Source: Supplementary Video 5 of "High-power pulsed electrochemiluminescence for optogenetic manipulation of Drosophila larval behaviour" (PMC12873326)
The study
The authors build semi-transparent, yellow-emitting ECLDs, drive them with trains of voltage pulses, and test them as light sources for optogenetics in first or second instar Drosophila larvae. The larvae express the light-gated cation channel CsChrimson (tagged with mVenus) under 412-GAL4 in "Down and Back" (DnB) interneurons, known from earlier work to trigger escape behaviour. CsChrimson needs the co-factor all-trans-retinal (ATR), given in the food.

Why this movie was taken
It is the off-target trial. One ATR-fed (ATR+) larva sits in a water droplet about 3 mm wide, about 2.1 mm to the side of the active pixel. It is filmed from below, through the device, on an inverted microscope (2x objective) under infrared light (peak 853 nm). The image is greyscale; no fluorescent marker is being read out. Each device has four independent 2 × 2 mm emitting areas (pixels). Trials last about 25 s, with alternating 4 s light on and 6 s light off, recorded at 20 frames per second. No clock or scale bar is visible in the supplied frames.

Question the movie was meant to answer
How does the larva's body posture and movement during light-on periods compare with light-off periods when it is not on a lit pixel?

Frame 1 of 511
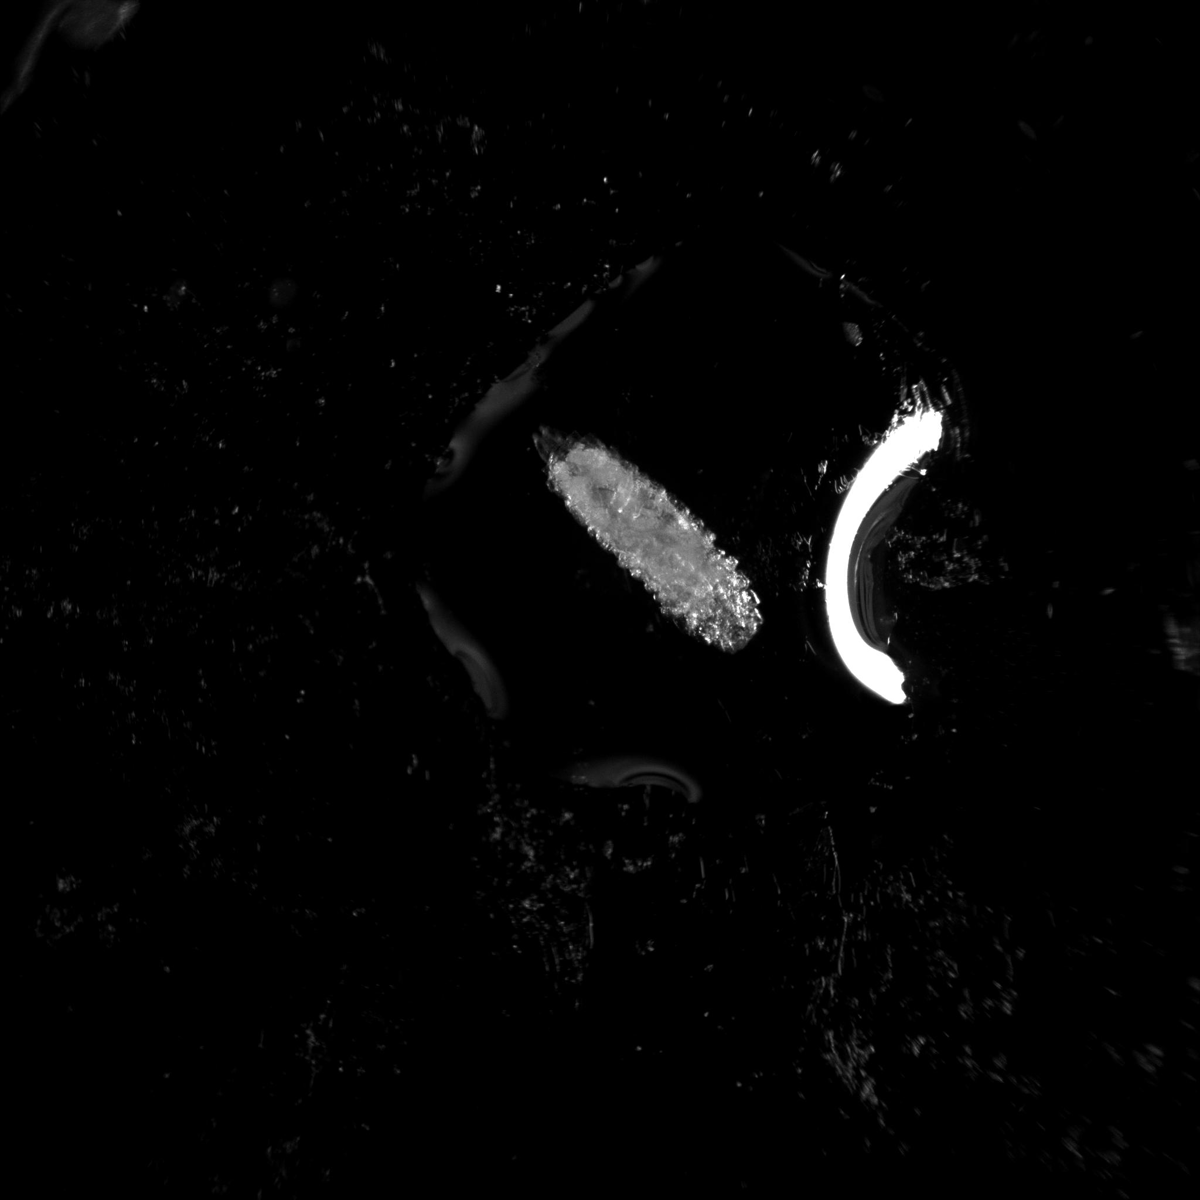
The animal is a young Drosophila larva, a segmented tube of body-wall muscle around a fluid-filled cavity. Waves of contraction passing from segment to segment drive crawling, while one-sided contraction bends the body. In earlier work, DnB interneurons in the nerve cord were found to collect input from nociceptive and touch neurons and to promote the C-shaped bend and rolling of escape [PMC5869015]. Here they carry CsChrimson, which with dietary retinal forms a working cation channel, so enough yellow light should depolarise them without any noxious stimulus. This larva has both channel and co-factor but lies about 2.1 mm from the active pixel, so the trial asks whether stray light is enough to recruit the escape circuit. The 853 nm infrared used for filming should barely activate the channel.

At this moment the larva lies nearly straight inside its droplet, with no C-bend and neither flank strongly shortened; it is about 1.75 mm long. Its narrow, translucent end finishes in two prongs, probably the paired posterior spiracles, so this is probably the tail and the broad, wrinkled end a drawn-in head. The tail tip points toward the nearby droplet edge. Larvae in wet food are known to 'snorkel' this way, keeping the posterior spiracles in contact with air [PMC5584988], though contact with air is not visible here. No pixel is glowing, so this posture is a starting reference in the dark.

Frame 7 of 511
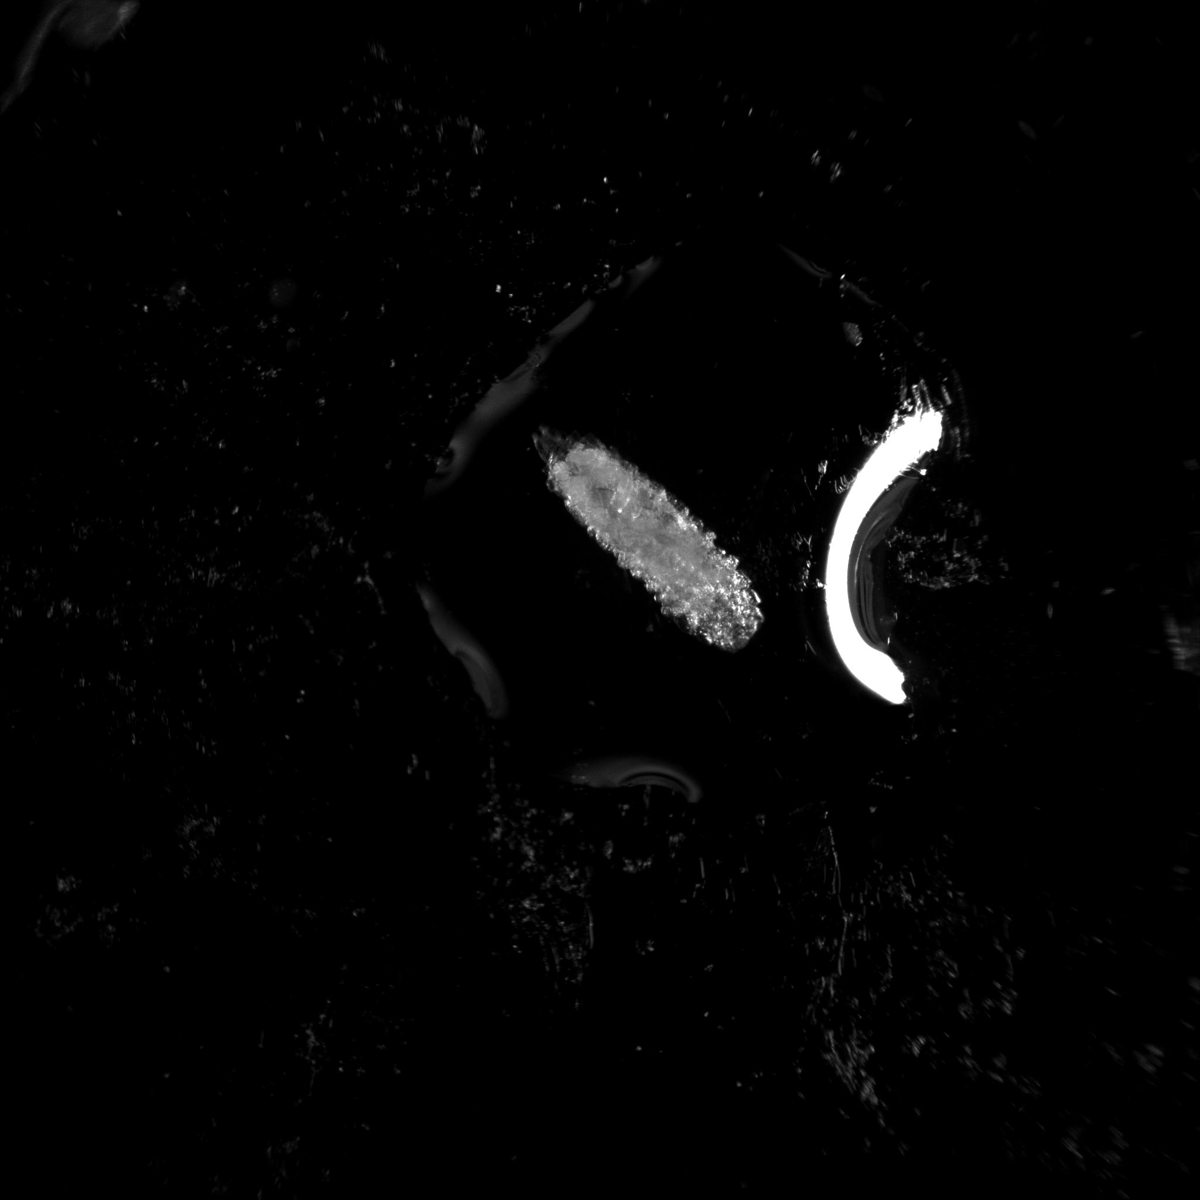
The larva holds its trunk and tail still in the dark while its blunt end, probably the head, makes a quick small sway. Over this roughly 0.3 s that end moves about 15 µm to one side and comes most of the way back, so its outline is nearly where it began, although scattering points in the cuticle or the tissue beneath have shifted. Longitudinal muscles on the two sides of the front segments are probably tensing in turn, as in weak side-to-side probing.

No bend, roll or contraction wave runs back along the body. In newly hatched larvae crawling freely, a wave takes about 1.2 s to pass [PMC3616270], so a third of a second without travel could simply be a pause. With no pixel lit, this is spontaneous motor activity, and it shows that the front segments can move before any light is given.

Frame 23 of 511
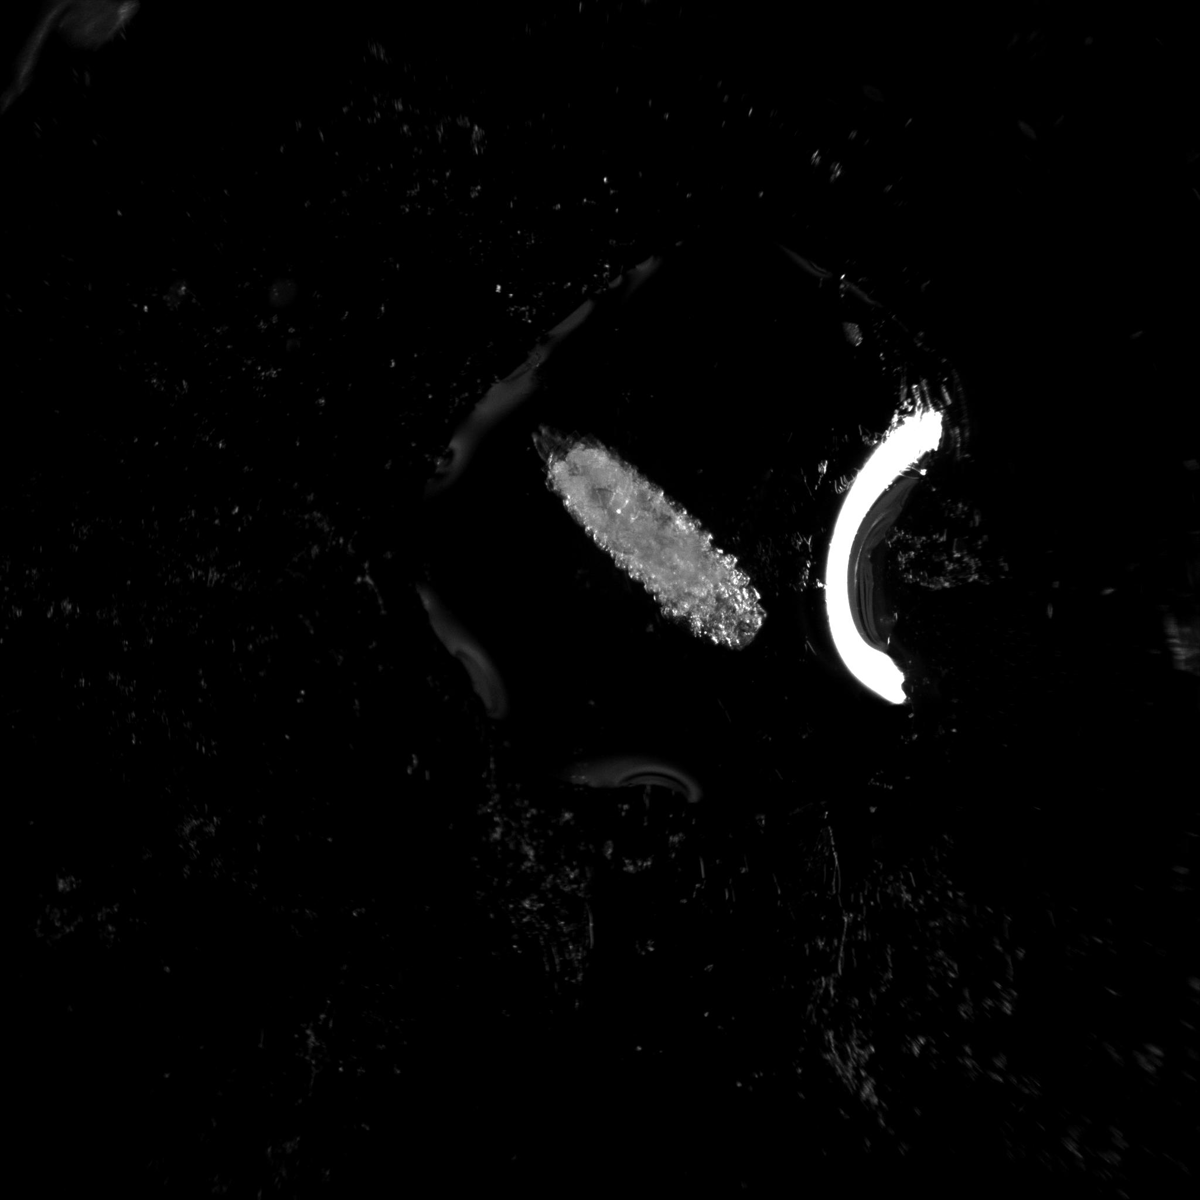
The larva keeps almost the same posture in the dark for about 0.8 s, without crawling or bending in escape. The blunt end drifts only about 5–10 µm outward and sideways, with no clear change in its width, and then holds there. The trunk stays straight and the opposite tip stays in place. The body is a fluid-filled tube of nearly constant volume, so holding a slightly displaced end probably means that longitudinal muscle tone on its two sides is close to balanced against internal pressure.

No contraction can be followed along the body, and the two flanks show no sustained difference in length. The motor system is therefore capable of small movements, but the larva is not crawling, and the DnB-linked C-bend is absent as expected without light. A tail held steady while only the front end shifts fits an animal anchored at the rear.

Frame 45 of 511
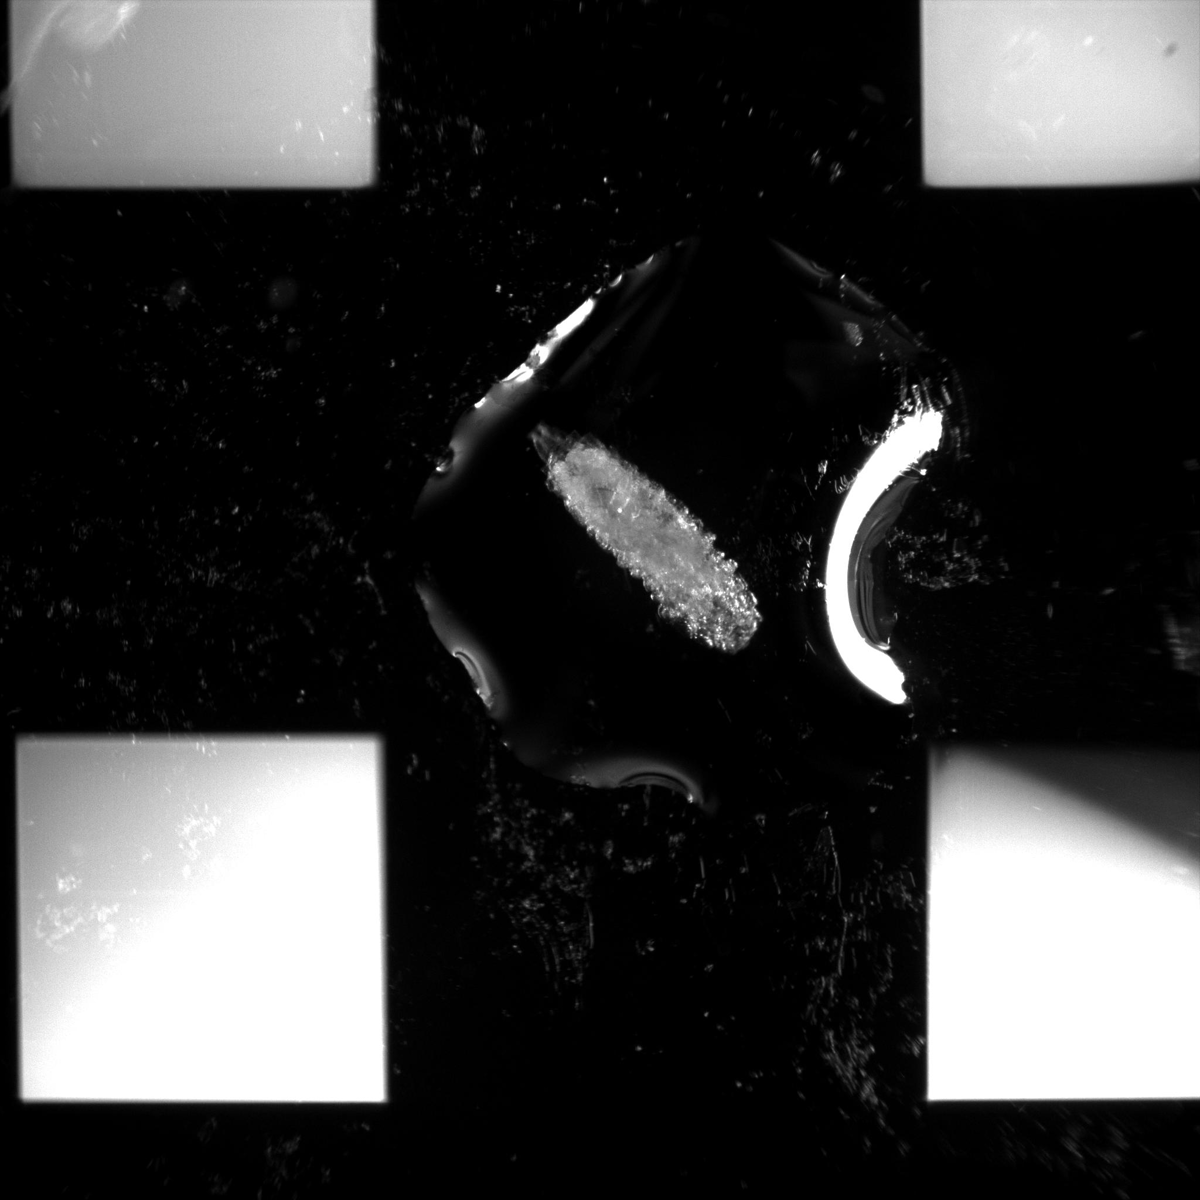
The larva is just entering its first light-on period, and its muscles have not yet produced any escape posture. All four pixels stay dark until they light together about 50 ms before this frame. In the last half second or so of darkness the blunt end swung about 30 µm sideways, back past its starting line, while the trunk and narrow tip stayed put. This is probably spontaneous probing by the front segments, and it sets the size of movement to expect without light. The larva lies in the gap between pixels, its blunt end roughly 1.1 mm from the nearest lit corner.

The droplet rim brightens with the pixels, so some stray light reaches the water, though how much reaches the nerve cord is unknown. CsChrimson opens within milliseconds in other work, but DnB neurons must still recruit downstream circuits and muscle before the body bends. The straight outline this soon therefore cannot show that the off-target dose is too weak.

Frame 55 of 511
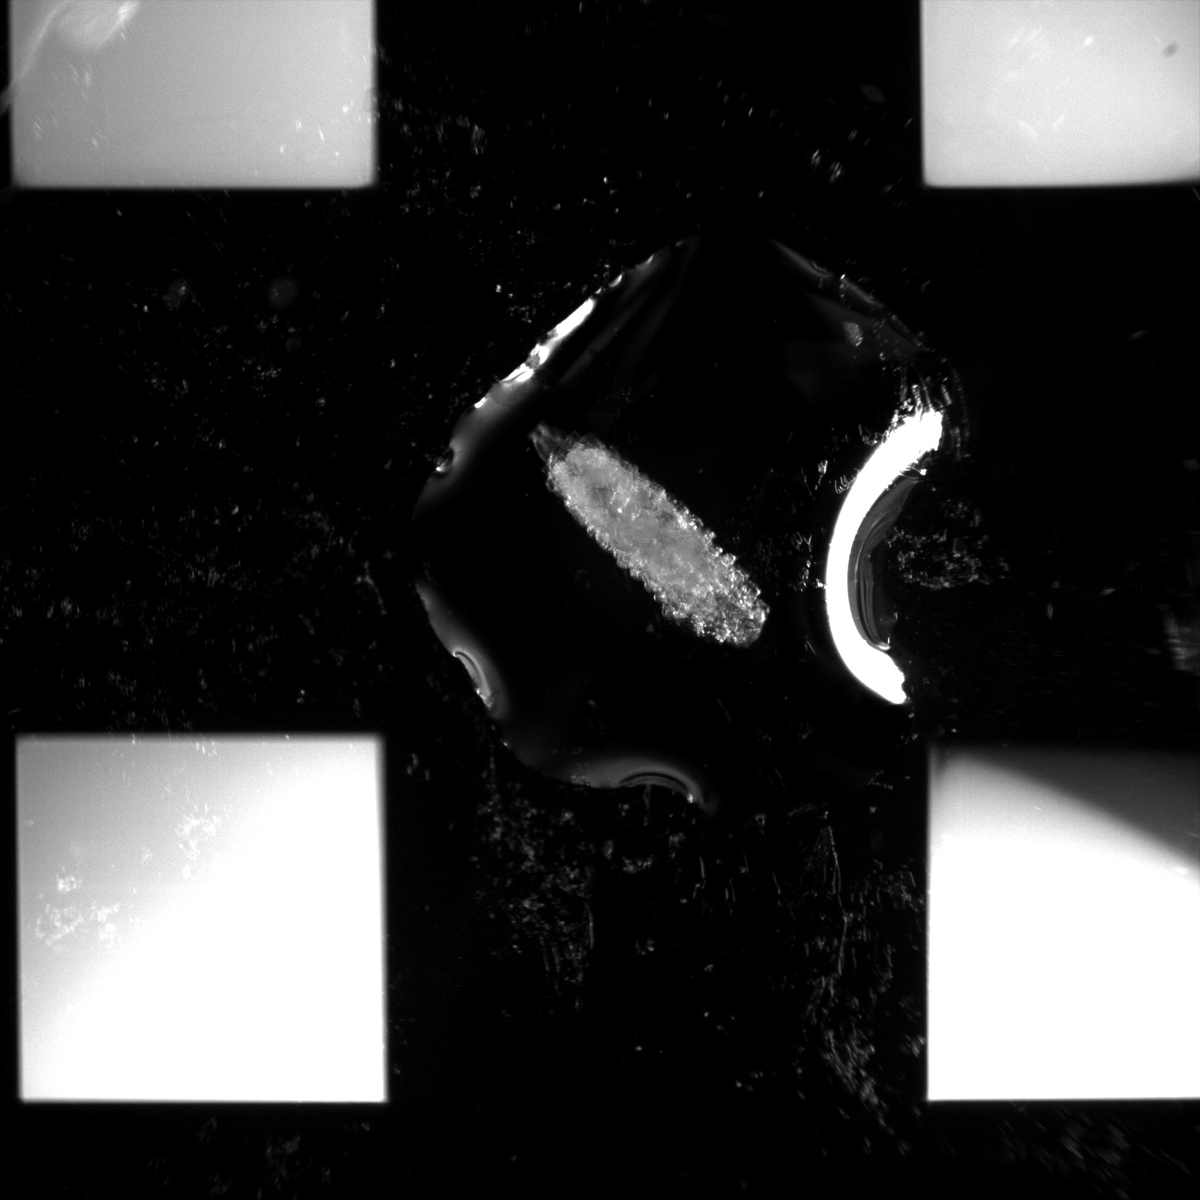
The larva is about half a second into the light and has not gone into escape: its trunk stays straight, the narrow tip stays put, and neither flank shortens as in a C-bend. Its blunt end swings back to the other side by roughly 40 µm and reaches about 15 µm further out, moving fairly steadily through the interval. Slightly unequal tension between longitudinal muscles on the two sides of those segments, with internal pressure extending them, would probably give this swing.

The swing turned round almost as the pixels lit, so a weak light effect cannot be excluded. However, the same end had just swung about 30 µm the other way in the dark, so this looks more like the return stroke of spontaneous probing. CsChrimson has had ample time to open if enough light reached the nerve cord. The missing bend therefore begins to suggest that stray light is not strongly recruiting the DnB escape pathway, but a weak drive could take longer to build up, so the rest of the 4 s pulse matters.

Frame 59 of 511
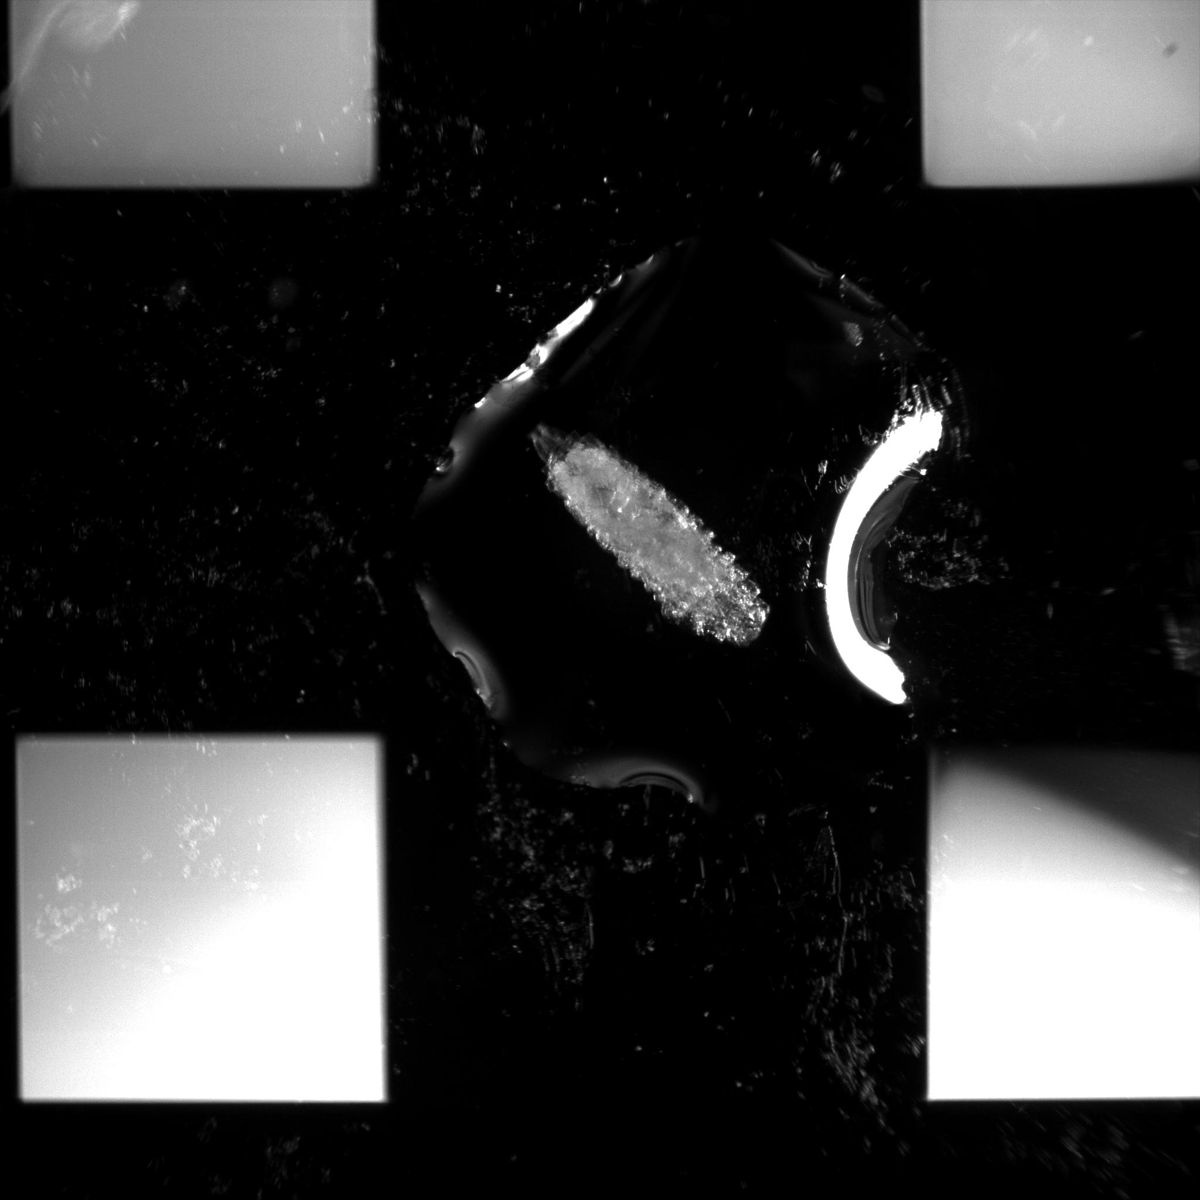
The larva holds its posture about 0.75 s into the light, and its muscles add no bend, roll or travelling contraction over these 0.2 s. The trunk stays straight and the narrow tip stays in place. The blunt end keeps its sideways position and draws back only a few micrometres, so that swing has stalled rather than grown into a C-bend. Longitudinal muscle tone there is probably steady for the moment against internal pressure.

The pixels flicker from frame to frame without a lasting fall in brightness, as expected if successive camera exposures catch different parts of the pulsed drive, so there is no sign that the stray dose to CsChrimson has declined. Any weak depolarisation of the DnB neurons remains below what is needed for visible escape. However, 0.2 s is short, and a pause like this also occurred in the dark, so it adds only modestly to the case against off-target recruitment.

